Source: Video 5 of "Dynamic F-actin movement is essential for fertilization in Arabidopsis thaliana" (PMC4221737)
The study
The authors image F-actin in living female gametes (egg cell and central cell) of Arabidopsis ovules, and use dominant-negative transgenes, inhibitors and mutants to test what the cytoskeleton and its regulators do around fertilization.

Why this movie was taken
It is one of a set comparing F-actin in mature central cells of wild type and of plants expressing altered forms of ROP8, a plant Rho-GTPase. Here the central cell expresses a dominant-negative form (DN-ROP8) from the ROP8 promoter. F-actin (white) is marked by Lifeact-Venus, driven by the central cell-specific FWA promoter. Ovules were dissected 2 days after emasculation, so no sperm cell is involved, and placed in assay medium without inhibitor. Spinning disk confocal, several z-planes per time point; single panel. Images 30 s apart, 31 frames; the printed clock (min:s) runs from 00:00 to 15:00. No scale bar; nucleus and cell ends are not labelled.

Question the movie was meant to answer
How is F-actin arranged in a DN-ROP8 central cell, and does it move over time; if so, where, in which direction and how much?

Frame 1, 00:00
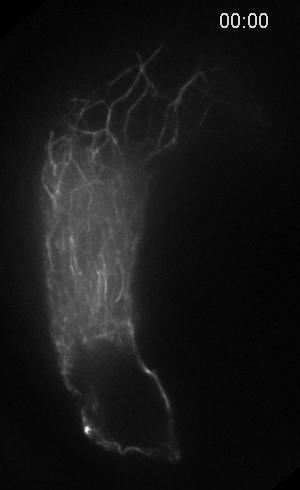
The central cell is the large, vacuolate female gamete that normally fuses with one sperm to found the endosperm. Its nucleus typically lies close to the egg apparatus. In wild-type Arabidopsis central cells, other work describes actin cables that move steadily inward from the cell periphery toward the nucleus, and sperm nuclear migration depends on F-actin (PMC6491811). ROPs are membrane-associated GTPase switches that, through effectors, regulate actin assembly. DN-ROP8 should interfere with that signalling, so this unfertilized cell tests whether ROP8 activity is needed to organise or move the meshwork.

The cell has not lost its F-actin. At one end, cables join into an open, polygonal network, probably in thin cortical cytoplasm around the vacuole. Through the middle, finer, mostly lengthwise cables lie in a diffuse haze, which may be unbound Lifeact-Venus or out-of-focus filaments in thicker cytoplasm. At the other end, bright actin rims a dark pocket. This is probably the micropylar end, with the egg apparatus dark because FWA drives the marker only in the central cell, though a vacuole is possible. Faint arcs in the middle might skirt the nucleus. No actin aster is seen, and none is expected here, because in other work the aster forms around the incoming sperm nucleus (PMC6491811). One frame cannot show whether the cables move.

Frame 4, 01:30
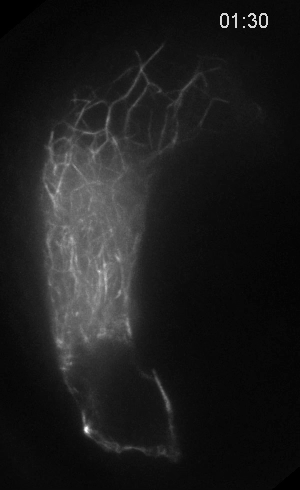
The DN-ROP8 central cell is remodelling its actin locally without visibly carrying the meshwork inward. In the open network at one end, the main junctions stay in place over 90 s, while a few side branches become clearer. The thicker lengthwise cables in the middle move by no more than about a hundredth of the cell's width, but fine filaments between them change from frame to frame and short, bright segments appear. This fits filament assembly, severing and bundling around a slow-moving scaffold, though small focus shifts could contribute.

The clearest loss is along the concave flank, in the cable joining the actin-rich middle to the rim of the dark pocket. It loses about four-fifths of its signal, and by 01:30 only a faint strand spans the opening gap. Its joint with the rim sags toward the far end of the pocket as it thins, which suggests that a cable under tension is weakening and going slack. It may also be slipping out of the imaged planes.

The faint mid-cell arcs did not persist, which weakens the suggestion that they skirt the nucleus. The lack of clear drift is what impaired ROP8 signalling might produce, but 90 s cannot exclude slow movement.

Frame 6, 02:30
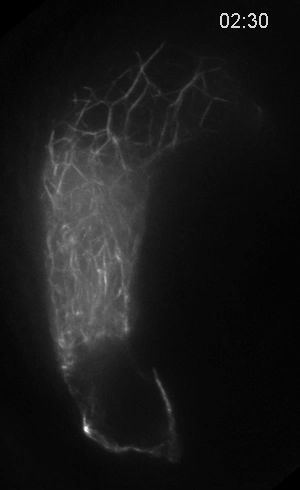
The DN-ROP8 cell keeps rearranging fine actin around cables that barely move. The polygonal network keeps its main junctions. The paired lengthwise bundles in the middle have moved only about 2% of the cell's width away from the dark pocket since 00:00, so there is no fast flow, but a slow creep cannot be dismissed.

The clearest change is along the concave flank. Short bright segments beside the bundles join into one longer, more continuous cable running to the edge of the actin-rich zone, by filament growth or bundling of neighbours. The corner of that zone, where the cable to the pocket's rim used to attach, starts to draw inward and away from the pocket. The last faint strand across the gap fades further, so the retreat probably follows from losing that tether, though a change in the pocket or in focus could add to it.

Near the opposite, convex flank, fine filaments gather into brighter curls, a local rearrangement. A thin arch appears mid-cell by 02:30, but one appearance cannot show that it surrounds the nucleus. Slow cables fit a ROP8 requirement for meshwork movement, though comparison with wild type is needed.

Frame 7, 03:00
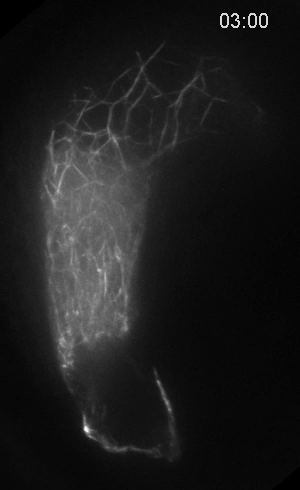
The DN-ROP8 central cell still remodels fine actin in place. The lengthwise bundle and bright spot beside it in mid-cell stay almost exactly where they were, as do the main network junctions, so this interval adds no sign of inward transport.

The thin mid-cell arch persists and becomes easier to follow, with one arm descending toward the flank cable while its crest stays put. It is therefore more than a one-frame flicker. It could be a filament curving around a vacuole or the nucleus, but neither is visible. Where that arm meets the flank cable, the compact bright segment opens into a small, narrow loop, as if bundled filaments had partly separated. Altered crosslinking or new filaments alongside could explain this, as could a slight focus shift.

The gap along the dark pocket's flank remains. Local turnover evidently continues with ROP8 signalling impaired, while any directed movement is too small to see here.

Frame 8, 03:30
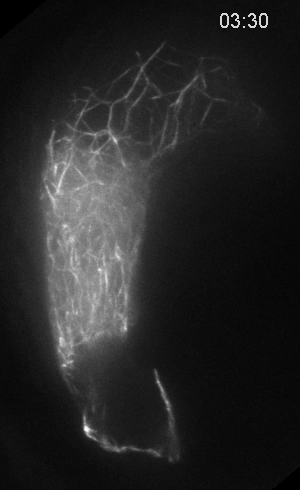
The DN-ROP8 cell keeps rewiring its fine actin between sites that hold their places over these 30 s. The bright spot, the lengthwise bundle beside it, the arch's crest and the network junctions all stay in register. The whole image, background included, brightens by about a third, so filaments that merely stand out more are not evidence of new actin.

The clearest real change is beside the bright spot, where scattered fragments give way to a thin, angled filament that reaches toward it and links neighbouring strands. This could be new assembly, end-to-end joining, or an existing filament swinging into the imaged planes. At the edge of the open network, the short stub near the convex flank begins to curve over into a hook. Also near the convex flank, the mid-cell curl contracts into a compact cluster, probably by local rebundling or disassembly.

The small loop on the cable near the concave flank narrows but stays forked at its end, so its filaments have not fully rebundled. So far, impaired ROP8 signalling leaves turnover intact while any directed movement is too small to see in a single interval.

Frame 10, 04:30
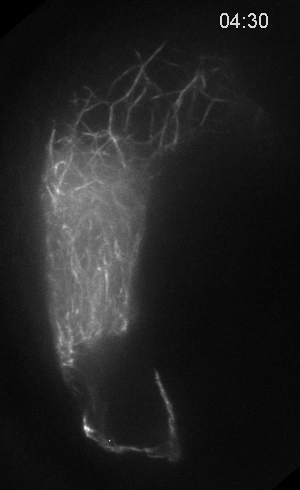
The DN-ROP8 cell is still swapping fine filaments around a scaffold that hardly travels. The mid-cell bright spot and the lengthwise bundle beside it shift by only about 1% of the cell's width, away from the dark pocket, and the main network junctions keep their places.

The link beside the bright spot proves short-lived: the angled filament changes to a peaked shape by 04:00, and by 04:30 the arm toward the spot has faded while the peak and its other arm remain. Severing, depolymerisation or tilting out of the imaged planes could do this. The arch's crest stays in place but fades. The whole image is also dimming again, so a general loss of brightness need not mean net actin loss.

On the cable near the concave flank, the forked segment opens into a clear, narrow loop by 04:30, as if its bundled filaments were separating again. Where the open network meets the actin-rich zone, the hook near the convex flank is distinct by 04:00 and persists; growth, myosin-driven buckling or swinging into view could bend it. Close by, small meshes around a junction are rearranged into a more radial cluster. Impaired ROP8 signalling therefore still permits local turnover and bending.

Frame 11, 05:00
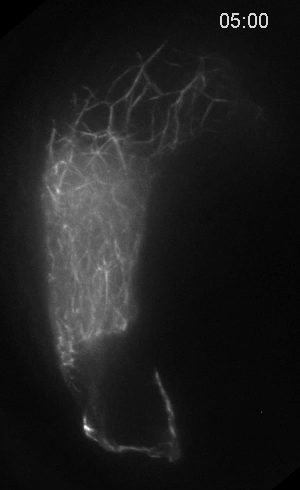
The DN-ROP8 cell goes on linking and consolidating fine actin around slow-moving cables, with no transport over these 30 s. The mid-cell bright spot, its neighbouring lengthwise bundle and the main network junctions stay in register.

The clearest gain is around that bundle. A thin oblique filament now branches from its upper end toward the concave flank, and a curved strand leads away from the bright spot. Nearer that flank, the looped segment becomes slimmer and runs almost continuously into the strands below it. End-to-end joining or filaments sliding into alignment could do this, as could a slight change in focus.

The arch's crest is easier to see again at the same place, so its earlier dimming was not lasting disassembly. In the open network, the cluster of small meshes sharpens into a star of short filaments without moving, and a cross-link beside it becomes clearer. Impaired ROP8 signalling thus still permits new connections, but they do not set the meshwork in motion.

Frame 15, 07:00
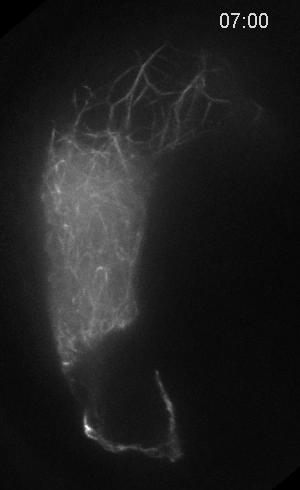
The DN-ROP8 cell now loses much of the lengthwise order of its mid-cell actin, and no flow carries the actin away. Between about 05:30 and 07:00 the lengthwise cables thin out and filaments of mixed direction remain, so alignment falls by nearly half. Severing and depolymerisation could do this, though the filaments also stand out less from the haze and a focus shift may contribute.

The mid-cell bundle shows the process most clearly. Its upper end joins the curved strand from the bright spot to form a hairpin by 05:30, and the bundle then loses its lower stretch, so the arm nearer the concave flank shortens through 07:00. The bend creeps by less than 1% of the cell's width. Its tip may have bent or joined its neighbour; tilting out of the imaged planes is possible. The site persists while its actin turns over.

Toward the concave flank, strands align into a longer curved path by 06:30, then weaken and partly break up by 07:00. The star in the open network also loses its form, although the main junctions remain. Impaired ROP8 signalling thus permits substantial remodelling with almost no transport.

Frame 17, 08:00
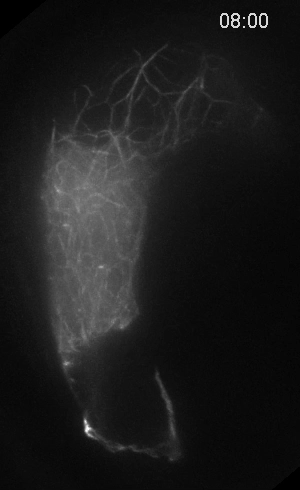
The DN-ROP8 cell takes apart the mid-cell hairpin while leaving its bend almost in place, so turnover continues without pulling the actin inward. The arm nearer the concave flank first becomes a thin, straighter strand by 07:30. By 08:00 both arms have faded and the bend is a compact bright spot. Severing and depolymerisation of the arms around a better-bundled or anchored core could do this, although tilting out of the imaged planes could contribute.

Closer to the open network, weak fragments resolve into a long, arched cable, faint at 07:30 and clear by 08:00, probably through bundling or joining of neighbouring filaments. Near the convex flank at the network's edge, two short hooks give way to one larger curl, while the main junctions hold position.

The cable lost beside the dark pocket has not been rebuilt: nothing rises above background along its former path. The corner of the actin-rich zone that it once reached now sits further from the pocket than at the start, by about a tenth of the cell's width. With ROP8 signalling impaired, cables still form and disappear, but no fast inward flow emerges by 08:00.

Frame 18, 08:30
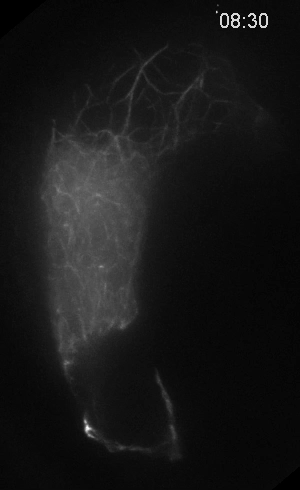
The DN-ROP8 cell keeps exchanging fine actin between fixed sites, with no inward transport over these 30 s. The compact spot left by the hairpin and the second bright spot, nearer the convex flank, both stay where they were, as do the main network junctions. Such persistent spots could be dense bundles or attachment points, though nothing here identifies what holds them.

The arched cable near the open network keeps its position, but its arm weakens while a short bright segment appears at its crest. The image as a whole is dimmer, yet the two parts change in opposite directions, so this is probably partial disassembly with local bundling. Between the hairpin remnant and the convex flank, a thin oblique cable emerges where only fragments were visible, and the strand leading from that flank farther up becomes more continuous.

At the network's edge, the large curl fades but its outline can still be followed, and the forked strand below it stands out. Impaired ROP8 signalling therefore still permits local assembly and loss without drift over this interval.

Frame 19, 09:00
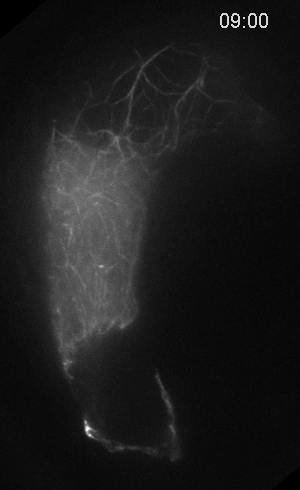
The DN-ROP8 cell adds a few fine filaments around its fixed sites, still without pulling the meshwork inward. The whole image brightens back after a dim frame, so only changes of shape count as gains. The clearest is a short angled filament that sharpens beside the hairpin remnant, on the side toward the concave flank, while several thin lengthwise strands stand out below. The remnant itself stays in place to within the resolution of the images. Assembly or bundling near this site could explain them, though a slight focus change could sharpen many filaments together.

Nearer the convex flank, the second bright spot joins the diffuse actin below it into a hooked bundle, so it is not a permanently compact structure. The arched cable keeps its place, but the bright segment at its crest fades and its arm does not recover, so that local bundling was brief. Toward the concave flank, scattered fragments form a longer strand reaching the cell edge.

In the open network, small meshes at the base are redrawn while the main junctions hold. Impaired ROP8 signalling still leaves local renewal without detectable drift over these 30 s.

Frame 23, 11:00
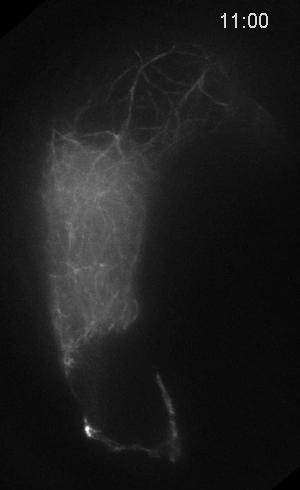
The DN-ROP8 cell builds a new crosswise cable between sites that hardly move, so actin is again rewired without being carried inward. The short filament on the concave side of the hairpin remnant is largely lost by 10:00. By 10:30 a cable instead reaches from a junction nearer the convex flank almost to the remnant, stopping just short of it, and it persists at 11:00. A separate short strand reaches in from the cell edge toward that junction. Filament growth with bundling, or capture of filaments already nearby, could make the cable. There is no sign that it pulls on the sites at its ends.

The hooked bundle near the convex flank lengthens toward the same junction by 10:30, but its lower part fades by 11:00, so some links last less than a minute. Near the pocket, a rounded area bordered by cables has grown darker, perhaps a vacuole displacing cytoplasm. In the open network, fine branches dim, perhaps partly through bleaching or focus, while the main junctions hold. Impaired ROP8 signalling thus leaves local assembly and loss active, with no fast inward flow.

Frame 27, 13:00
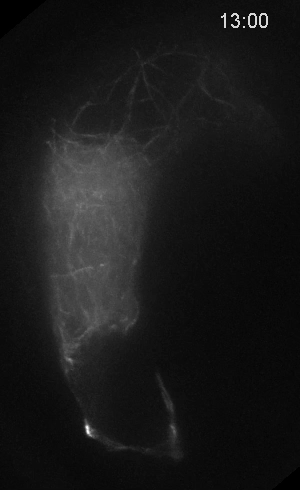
The DN-ROP8 cell completes the crosswise connection in mid-cell, again by rewiring in place without carrying actin inward. The short strand from the cell edge joins the junction by 12:00, and by 12:30 one smooth cable runs from the edge almost to the hairpin remnant. The small gap before the remnant is still open, and the remnant has not moved, so the cable grows toward this site without a visible attachment to it. End-to-end joining or bundling could align the pieces.

The short lengthwise bundle near the convex flank extends to meet this cable by 12:00, then thins and loses its lower stretch by 13:00. Growth or annealing followed by severing fits, though tilt out of the imaged planes is possible.

The open network changes more than before: its uppermost junction stays, but the thick branch across from it fades and the junction at its base loses its sharp angle. Bleaching or focus may contribute to the dimming, but not easily to the altered geometry. The main junctions are therefore persistent, not permanent, and impaired ROP8 signalling still leaves no detectable flow over these two minutes.

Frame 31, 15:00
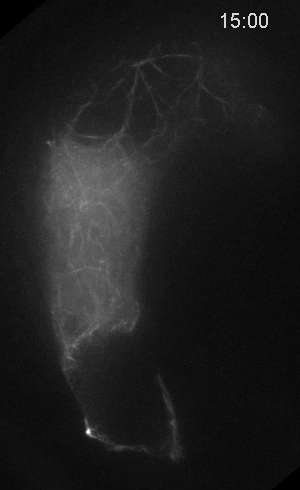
The DN-ROP8 cell ends the movie still recycling actin locally, with only a slow creep in mid-cell. The lengthwise bundle near the convex flank regrows down to the crosswise cable by 13:30, stays joined through 14:30, then loses its lower stretch again by 15:00. Repeated loss and return along the same path suggests severing and reassembly along a persistent track. The crosswise cable thins and fades at the cell edge, while its inner end now reaches below the hairpin remnant. That remnant shifts by about its own thickness away from the dark pocket, mostly in the last minute.

In the open network, the uppermost junction shifts slightly sideways as neighbouring branches straighten or are replaced, so it can yield to local tension or remodelling. The bright actin on the pocket's rim condenses into a compact spot.

Across 15 min, the remnant has crept about a tenth of the cell's width away from the pocket, while the network has made no net advance toward it. In the wild-type movie of the same set, network cables advance toward the pocket end by roughly 4% of the cell's width every minute. The near-stillness here therefore fits a ROP8 requirement for inward movement, which other work also reports as reduced by DN-ROP8 (PMC6491811).

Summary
The Arabidopsis central cell, here unfertilized and expressing DN-ROP8, keeps an extensive F-actin cytoskeleton and renews it locally with almost no net transport. At 00:00, cables form an open polygonal network at one end, finer lengthwise cables fill mid-cell, and actin rims a dark pocket, probably beside the egg apparatus. By 03:00, one flank of that rim has lost its link to the actin-rich zone, by disassembly or by leaving the imaged planes, and the zone's corner there draws back from the pocket. In mid-cell, a lengthwise bundle becomes a hairpin by 05:30 and a compact spot by 08:00, while lengthwise alignment falls by about half. The spot then loses and gains neighbouring filaments until 15:00, and a crosswise cable assembles toward it between 10:30 and 12:30. The network's main junctions hold for most of the movie, but by 15:00 several branches have been lost or redrawn. Growth, severing and bundling probably drive this turnover. ROP8 signalling, through its effectors, may normally help turn such turnover into directed movement.

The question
F-actin forms a coarse, probably cortical network at one end, fine and at first mainly lengthwise cables in mid-cell, and a rim around the pocket. It moves locally: filaments bend, join, fade and reappear within 30 s to a few minutes. The only coherent motion is slow. The mid-cell spot creeps away from the pocket by about a tenth of the cell's width in 15 min, roughly three times its own thickness, faster before 07:00 than between 07:00 and 14:00. Nearby actin creeps the same way, while the network shows no net advance (under about 0.2% of the cell's width per minute). In the wild-type movie of the same set, and at first in the constitutively active ROP8 movie, network cables advance toward the nucleus and pocket end by about 4% of the cell's width per minute. The DN-ROP8 cell thus lacks the fast inward flow, in agreement with other work (PMC6491811). Limits: one cell per movie, no scale bar, an unmarked nucleus, falling contrast and stepwise changes in image brightness.

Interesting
1. Actin returns repeatedly to the hairpin site (05:30–15:00), which itself creeps slowly. It may be a cortical anchor or nucleation site. Persistence is clear; the mechanism is a guess. Co-imaging formin, myosin or membrane markers, with photobleaching of the spot, would test it.

2. As the rim's link fades (00:00–03:00), its joint sags and the corner of the actin-rich zone retreats by nearly a tenth of the cell's width by about 06:00, then partly returns. The early mid-cell creep has the same direction and timing, so it may be relaxation after a tether is lost, not ROP8-driven flow. I am moderately sure of the timing but not that the cable broke. Full z-stacks and laser cutting would tell.

3. Mid-cell actin loses its lengthwise order mostly between 05:30 and 08:00, and a small rounded area near the pocket darkens from about 08:00. Added noise alone does not explain the loss of order, but focus might. The dark area could be a vacuole or, less likely, the nucleus; an arch in mid-cell is another candidate for the nuclear edge. Nuclear and tonoplast markers with lower-dose imaging would test this.

